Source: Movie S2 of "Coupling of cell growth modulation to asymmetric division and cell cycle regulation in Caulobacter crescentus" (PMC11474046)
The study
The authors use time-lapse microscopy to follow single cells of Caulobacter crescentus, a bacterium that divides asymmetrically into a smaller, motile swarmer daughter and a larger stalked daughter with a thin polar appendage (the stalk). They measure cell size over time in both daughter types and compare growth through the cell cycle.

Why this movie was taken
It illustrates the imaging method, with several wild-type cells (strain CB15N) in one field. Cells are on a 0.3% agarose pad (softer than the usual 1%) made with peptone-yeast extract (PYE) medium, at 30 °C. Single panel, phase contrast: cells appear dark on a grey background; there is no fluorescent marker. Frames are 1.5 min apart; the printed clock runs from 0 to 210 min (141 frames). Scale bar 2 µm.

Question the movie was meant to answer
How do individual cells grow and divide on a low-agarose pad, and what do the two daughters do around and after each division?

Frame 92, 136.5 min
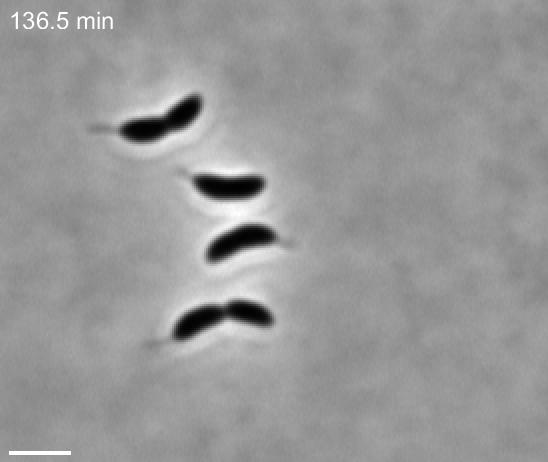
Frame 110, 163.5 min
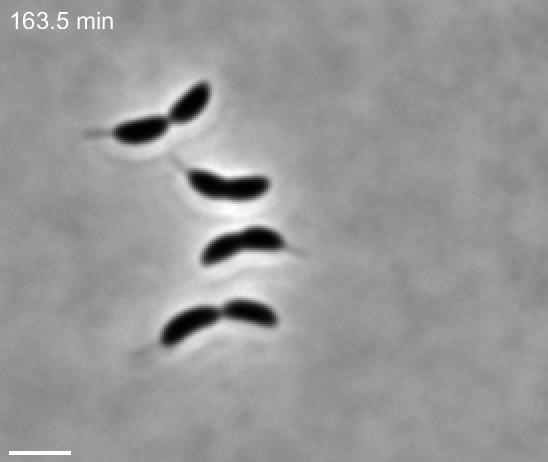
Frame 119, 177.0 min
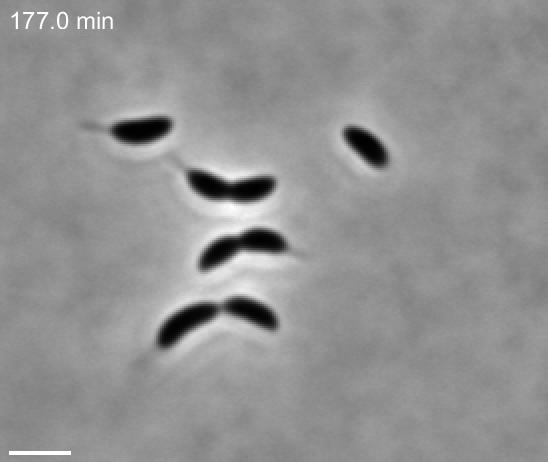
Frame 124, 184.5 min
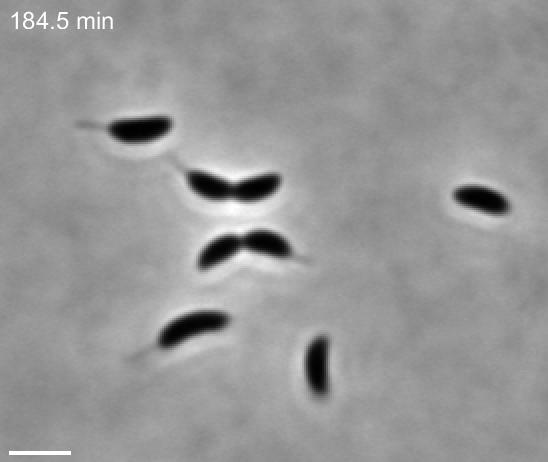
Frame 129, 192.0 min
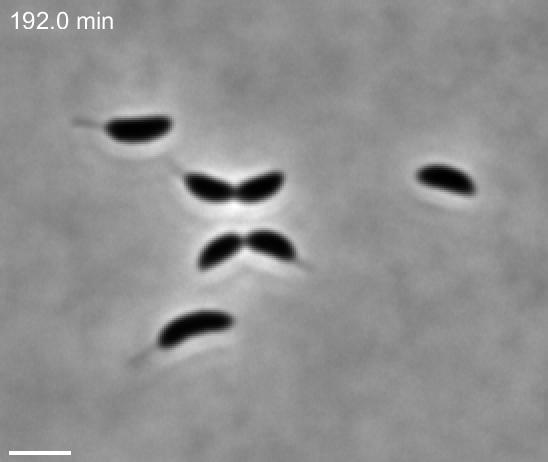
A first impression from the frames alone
Still-joined halves grow at different rates, close to those of separate stalked and swarmer newborns. Seen: while the thin bridge persists, the stalked half lengthens from about 1.8-1.9 to 2.4 um and the swarmer half from about 1.6-1.7 to 2.0 um. That is roughly 12-14 against 6-8 nm/min. The same movie gives about 13-14 nm/min for separated stalked daughters and 6-8 nm/min for young swarmers. The notes treat this cell only as a slow cleavage and say both halves grew. Known: the cytoplasm can seal before the envelopes part, letting CtrA activity diverge. Inference: the halves may already have run daughter-specific growth programs while tethered, so the growth asymmetry would follow compartmentalization rather than physical release. Alternatives are off-centre wall synthesis on the stalked side of the bridge, or outline error of about 0.1 um. One cell only.

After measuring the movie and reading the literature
Joined daughter halves grow at unequal rates
In one dividing Caulobacter cell (one of six divisions in this movie) whose halves stayed joined unusually long, the stalked half enlarged about one and a half to two times as fast per unit size as the swarmer half, which the source paper's model and population curves already cover.

What could not be tested comes first. No marker shows whether, or when, this cell's cytoplasm had sealed, and growth alone does not date the onset. The mechanism is therefore inferred.

A Caulobacter mother divides into a stalked and a swarmer daughter. In this movie one stalked cell's second division lingers, a thin bridge holding the halves together to about 183 min. The reader noticed that the halves grew at different rates while joined.

For that cell the observation holds. At four outline thresholds the stalked half enlarged by 0.55-0.58% per minute and the swarmer half by 0.30-0.39%; the difference excludes zero every time and in both halves of the window. Separated stalked cells here grew at 0.49-0.66% and separated swarmers at 0.30-0.41%. Length rates depend on the threshold, so the reader's exact nm/min do not hold.

It is not general. Of ten divisions that could be measured in three movies, three show the late bias: one of six here, one of two in S1, one of two in S3. The rest show none, or no consistent sign, and one S3 division shows the opposite. In this movie and S1 the two biased divisions are the two with the longest deeply pinched stage. In S3 the halves do not differ at first (frames 112-126); the bias appears from about frame 120, as the replication marker duplicates in the stalked half but not yet in the swarmer half.

This fits sealing first and separation later, each half then following its own cell cycle with the swarmer slowed longer (about 65% for this cell). An imbalance before sealing, such as off-centre wall growth, is not excluded: the early stage shows a difference at one threshold and none at another.

The source paper states this idea. It defines birth as the splitting of the pinched mother's outline, benchmarks that against DivK, and concludes that the slowdown starts in the mother before separation and affects swarmers more. Fig. 3A outlines both joined halves and Fig. 3D,E plot growth from that moment in hundreds of cells; Figs 4, S3 and S4 repeat it. It does not plot sibling pairs confined to the joined interval. An earlier study found the stalked share of length constant on average during the cycle (PMC4894450), which matches the divisions without bias.

Verdict: real in this cell, present in a minority of divisions, and an illustration of the paper's stated result.

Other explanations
1. Imbalance present before sealing, such as off-centre wall synthesis: about 25%, not excluded; early-stage result disagrees between thresholds, and no wall label exists. 
2. Outline or split-line error: about 5%. It shifts length rates, but the area difference survives thresholds 60-130 and both halves of the window. 
3. Crowding or a neighbour's halo on the swarmer half: about 5%; free swarmers also grow slowly. 
4. Larger size alone: does not by itself give a difference in relative rate.

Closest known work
PMC11474046 (source, opened) is nearest: same strain, pad and inference, population curves from near sealing onward. Left as new: only the single-pair growth contrast confined to the joined interval. PMC4894450 (opened at passages): in stalked-cell lineages the stalked part's share of total length stays constant on average during the cycle, i.e. no length bias between halves; the divisions without bias fit this, the long-joined ones depart from it. PMC5607218 (opened at passages): delta-ftsE cells stay joined by thin tubes because inner membranes fail to fuse, so a thin bridge need not mean sealing; the passages read do not compare growth of the halves. The membrane-fusion timing (18 +/- 5 min, ref. 39) was seen only as quoted in the source.

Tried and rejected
A check gave no output; rerun on crops. A2's swarmer half appeared to shrink in a check because the crop cut it; fixed in a check. B1 deep-stage slopes and the o1_Sw and o3_1 fits of a check are tracking failures and are not used. My first statement that S3 repeats 'clearly' over frames 112-145 was too broad: that window mixes an early part without bias, a later part with it, and frames where the halves may only touch. Piecewise fits gave no supported onset for B2 or S3. In S3 frames 108-118 the large difference (4.9-9.5) comes with a swarmer area drop at threshold 85, read as focus or split-line error, not growth. S1 first division differs in sign between thresholds and counts as no bias.

